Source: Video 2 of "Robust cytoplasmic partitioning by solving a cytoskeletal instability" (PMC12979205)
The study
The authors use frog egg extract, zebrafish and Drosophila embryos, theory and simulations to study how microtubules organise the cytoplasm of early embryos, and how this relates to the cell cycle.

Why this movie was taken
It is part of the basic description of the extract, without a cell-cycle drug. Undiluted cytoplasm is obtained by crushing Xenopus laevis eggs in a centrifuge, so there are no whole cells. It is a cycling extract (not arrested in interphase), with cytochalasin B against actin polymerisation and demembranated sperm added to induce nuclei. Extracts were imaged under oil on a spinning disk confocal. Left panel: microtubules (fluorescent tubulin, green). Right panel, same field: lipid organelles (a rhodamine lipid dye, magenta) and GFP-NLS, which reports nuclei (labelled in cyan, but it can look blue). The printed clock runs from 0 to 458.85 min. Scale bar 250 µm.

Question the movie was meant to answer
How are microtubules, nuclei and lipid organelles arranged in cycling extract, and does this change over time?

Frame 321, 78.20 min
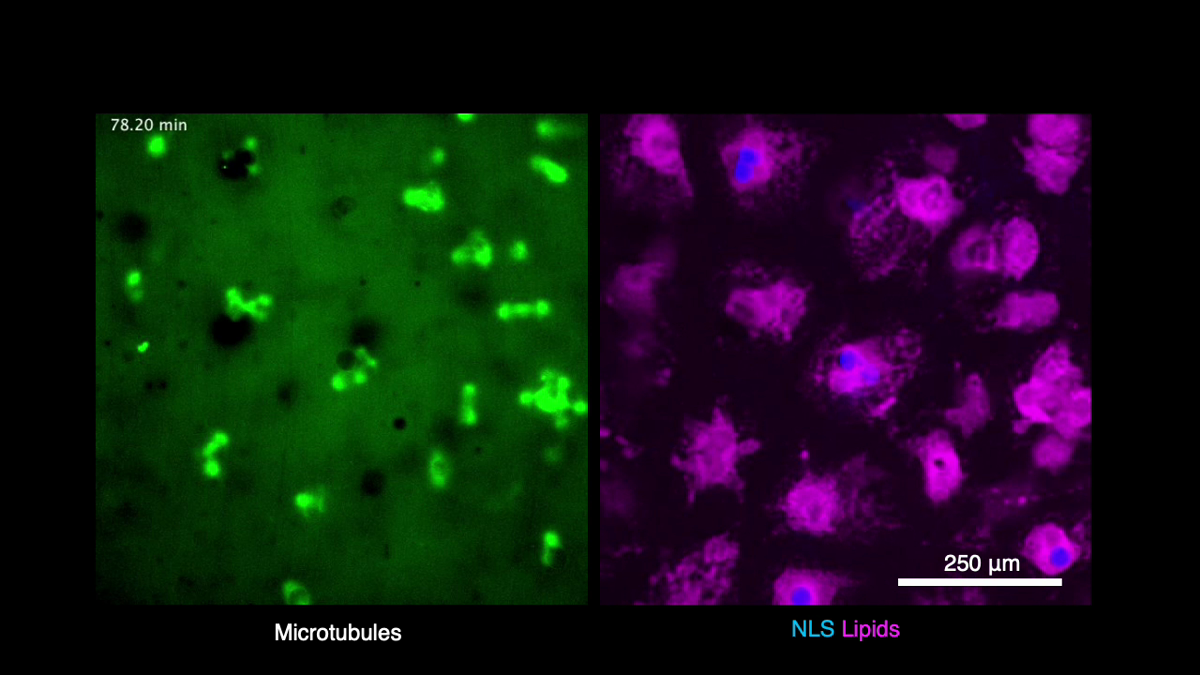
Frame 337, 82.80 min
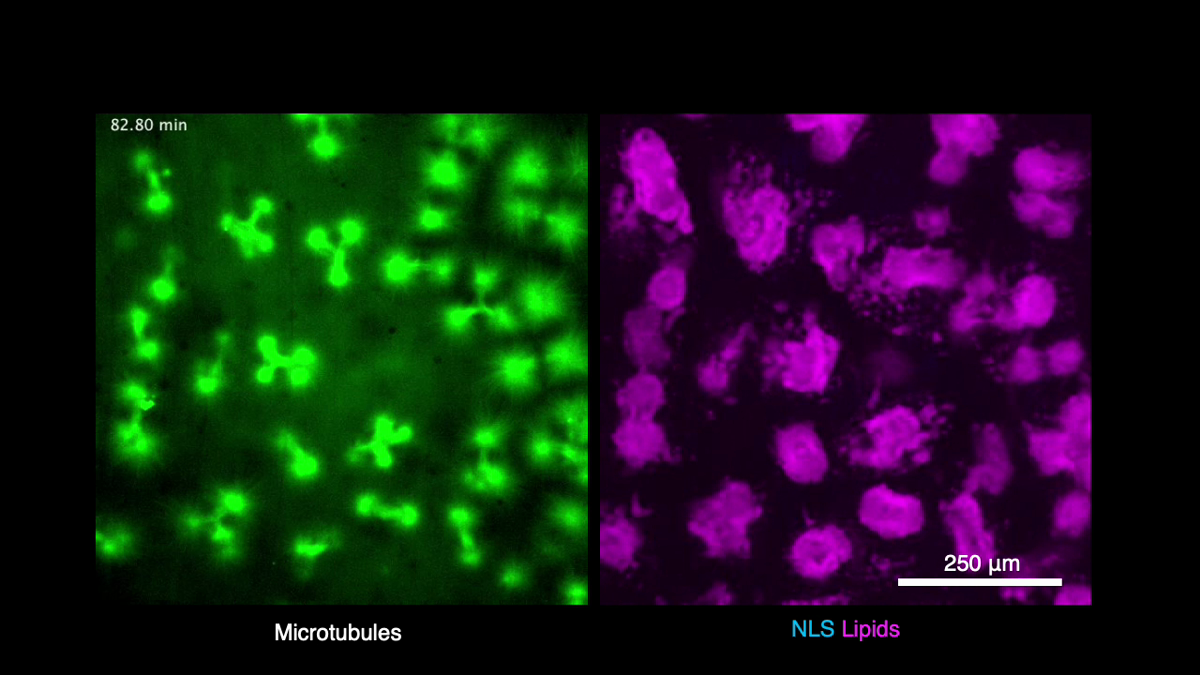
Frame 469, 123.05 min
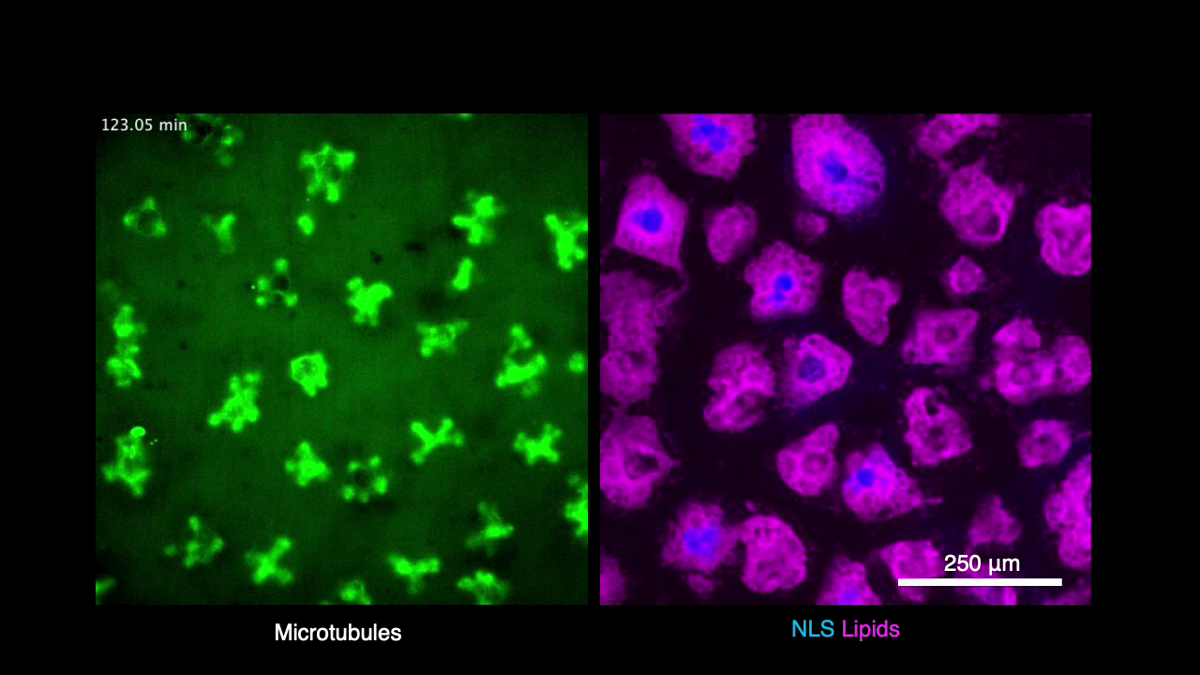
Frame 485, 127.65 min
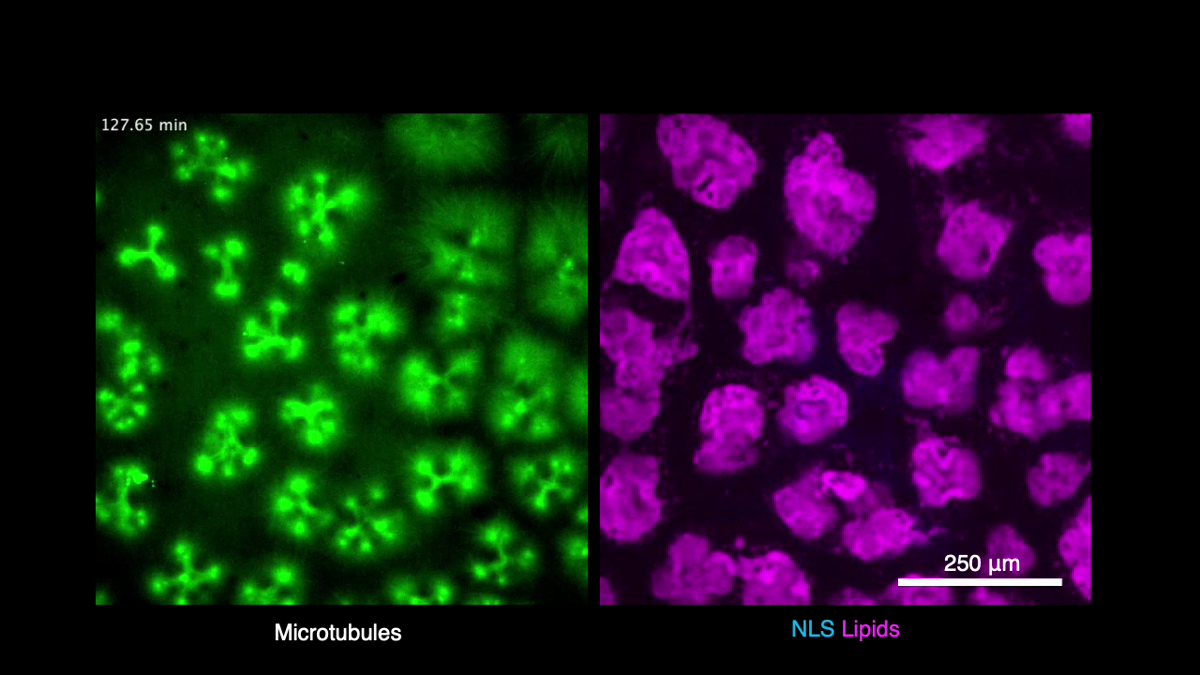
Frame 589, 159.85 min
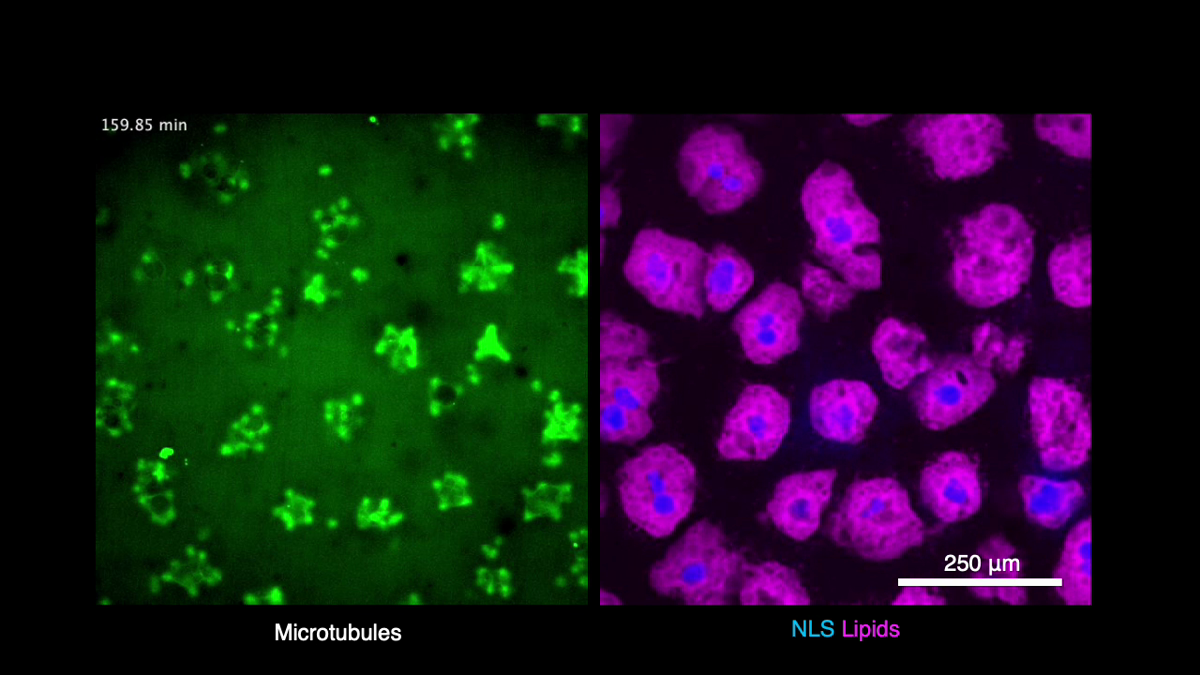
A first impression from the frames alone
Compartments fade during interphase and return at mitotic entry in nearly the same place. Seen: one compact lipid mass is bright at 92.00 min, a faint ghost at 104.65 and 118.45 min, and full again at 123.05 min within a few tens of µm of its earlier place. Nuclei around it can be matched from 118.45 to 123.05 min with only a modest common shift, so lateral inflow does not easily explain the many masses that appear between them. Inference: interphase asters may push or pull some compartments out of the focal plane, and loss of long microtubules lets them return. The tiling would then be three-dimensional and 'breathe' with the cycle, and compartment counts from one plane would rise and fall for that reason. Alternative: the organelles truly disperse and regather in place.

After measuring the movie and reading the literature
Compartments fade in interphase and return at mitosis
In cycling frog egg extract, some organelle compartments fade from the image during interphase and reappear within minutes at mitotic entry, and in the four sites followed by hand this looks like movement up or down through the imaged plane, although no depth measurement exists.

The deciding test, a z-stack, does not exist for this movie, and unbiased tests of the key evidence were mixed. What follows is narrower for that reason.

Undiluted frog egg cytoplasm organises into islands of organelles around nuclei. The first reader saw one island fade in interphase and return at mitotic entry, and guessed that islands leave the focal plane.

The fading and return are real. Lipid signal rises at 10 of 10 mitotic entries, 1.38 to 1.79-fold in five early ones, and decays slowly between. At 116 to 123 minutes masses appear in dark gaps as blurred discs. 'The same place' is only partly true: 47 of 104 faded patches were at least half refilled, more by area than chance in each of three cycles, but areas without earlier lipid also filled.

One part is wrong: the named island has a nucleus, seen as it fades and as it returns. At 123 minutes many islands lack GFP-NLS because their nuclei have broken down; 26 of 26 lipid masses touch bright microtubules at frame 472.

The evidence for depth comes from the tubulin channel. At 4 of 4 sites that I chose by hand in one cycle, a dark blurred ring occupies the site before the mass appears and collapses as it does. Darkening was measured at three and clear widening at two. A nucleus arrives at two, when new nuclei cannot assemble. Only the named island was watched both leaving and returning. A neighbour stays sharp in one clear example, so a global refocus is unlikely. Similar cases appear by eye in the next two cycles.

Against this, dark spots across the whole field predicted returns in one of three cycles, and a looser count did not beat controls in any convincing way. Depth motion is thus likely for the sites followed (0.8) but only even odds as the main cause of the field-wide rise. Swelling at mitosis surely adds to it, and I did not separate the two.

The cause is untested. Release from asters, buoyancy and flow would look alike. Other movies help little: one cycling movie shows a weak area oscillation and mostly visible masses, and arrested extract shows no cyclic return.

The paper plots oscillating compartment area and times the cycle from it. I found no mention of loss from and return to the plane, but Fig. 5 and other figures stayed unopened, and only the source paper was opened. The period is unaffected; single-plane areas may mix size with depth.

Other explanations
1. Compartments contract in interphase and swell in all directions at mitosis, so masses above or below grow into the section. For: existing masses grow at mitosis, and in Video 9 area rises while most masses stay visible. Against: does not by itself explain rings that widen and then collapse, or a nucleus arriving. As an addition 0.7; as the main cause of the field-wide rise 0.3. Not separated from depth motion.
2. Organelles disperse and regather in place. Against: the nucleus of the named mass fades too and a ring remains there (site B). 0.05.
3. Global focus drift or refocus. Against: staggered returns and a neighbour that stays sharp (one clear example). 0.04.
4. Lateral inflow. Against: the followed masses brighten as blurred discs in place. For: masses also fill areas that had no lipid before and some drift by tens of um. As a contribution 0.3; as main cause 0.08.
5. Bleaching or display scaling. Explains the late decline, not repeated local rises. 0.03.
6. Rings are lipid droplets (dark circles in Extended Data Fig. 1h). Against: all 4 followed rings end where a nucleus or spindle appears. Many other dark spots may be droplets, which could be why the map-wide tests are weak.

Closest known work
PMC12979205 (source, the only paper opened): same movie, reports compartment area that oscillates with the cycle and nuclei relocated by dynein in arrested extract. Left as new: compartments that disappear from and re-enter the image with their nuclei, with ring shadows, probably by depth motion.
Abstract or opening only: PMC7314552, dimensions of the medium alter nuclear positioning and mitotic waves in Xenopus extract; its full text could describe movement in depth and was not checked. PMC7755385, nuclei as pacemakers; timing, not depth. PMC7759381, asters and organelles co-move in frog extract; aster separation, not a cyclic return. PMC13640693, local softening drives actomyosin flows in embryos; here actin polymerisation is blocked.

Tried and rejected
Came out against or undecided: loose shadow count, no separation from controls (28/49, 18/43, 19/44 vs 0.55, 0.46, 0.36). Map test of dark spots, clear in 1 of 3 cycles. Few new patches had been bright at the previous mitosis (8/23, 5/16), with the caveat that phase correlation gave an implausible 50 px shift in cycle 1, so those patch sets are not relied on. The shadow follower lost site B and jumped to neighbours at the others outside the shadow period; the NLS values it gives at B and D after frame 457 may come from neighbours, so B is judged by eye.
Checked and not the cause: saturation, repeated frames, one global refocus (by eye).
Not done, no calls left: separating swelling from movement; blind choice of sites; ring tests in other movies; Videos 7 and 8; Fig. 5; full text of PMC7314552. No depth in um was estimated.

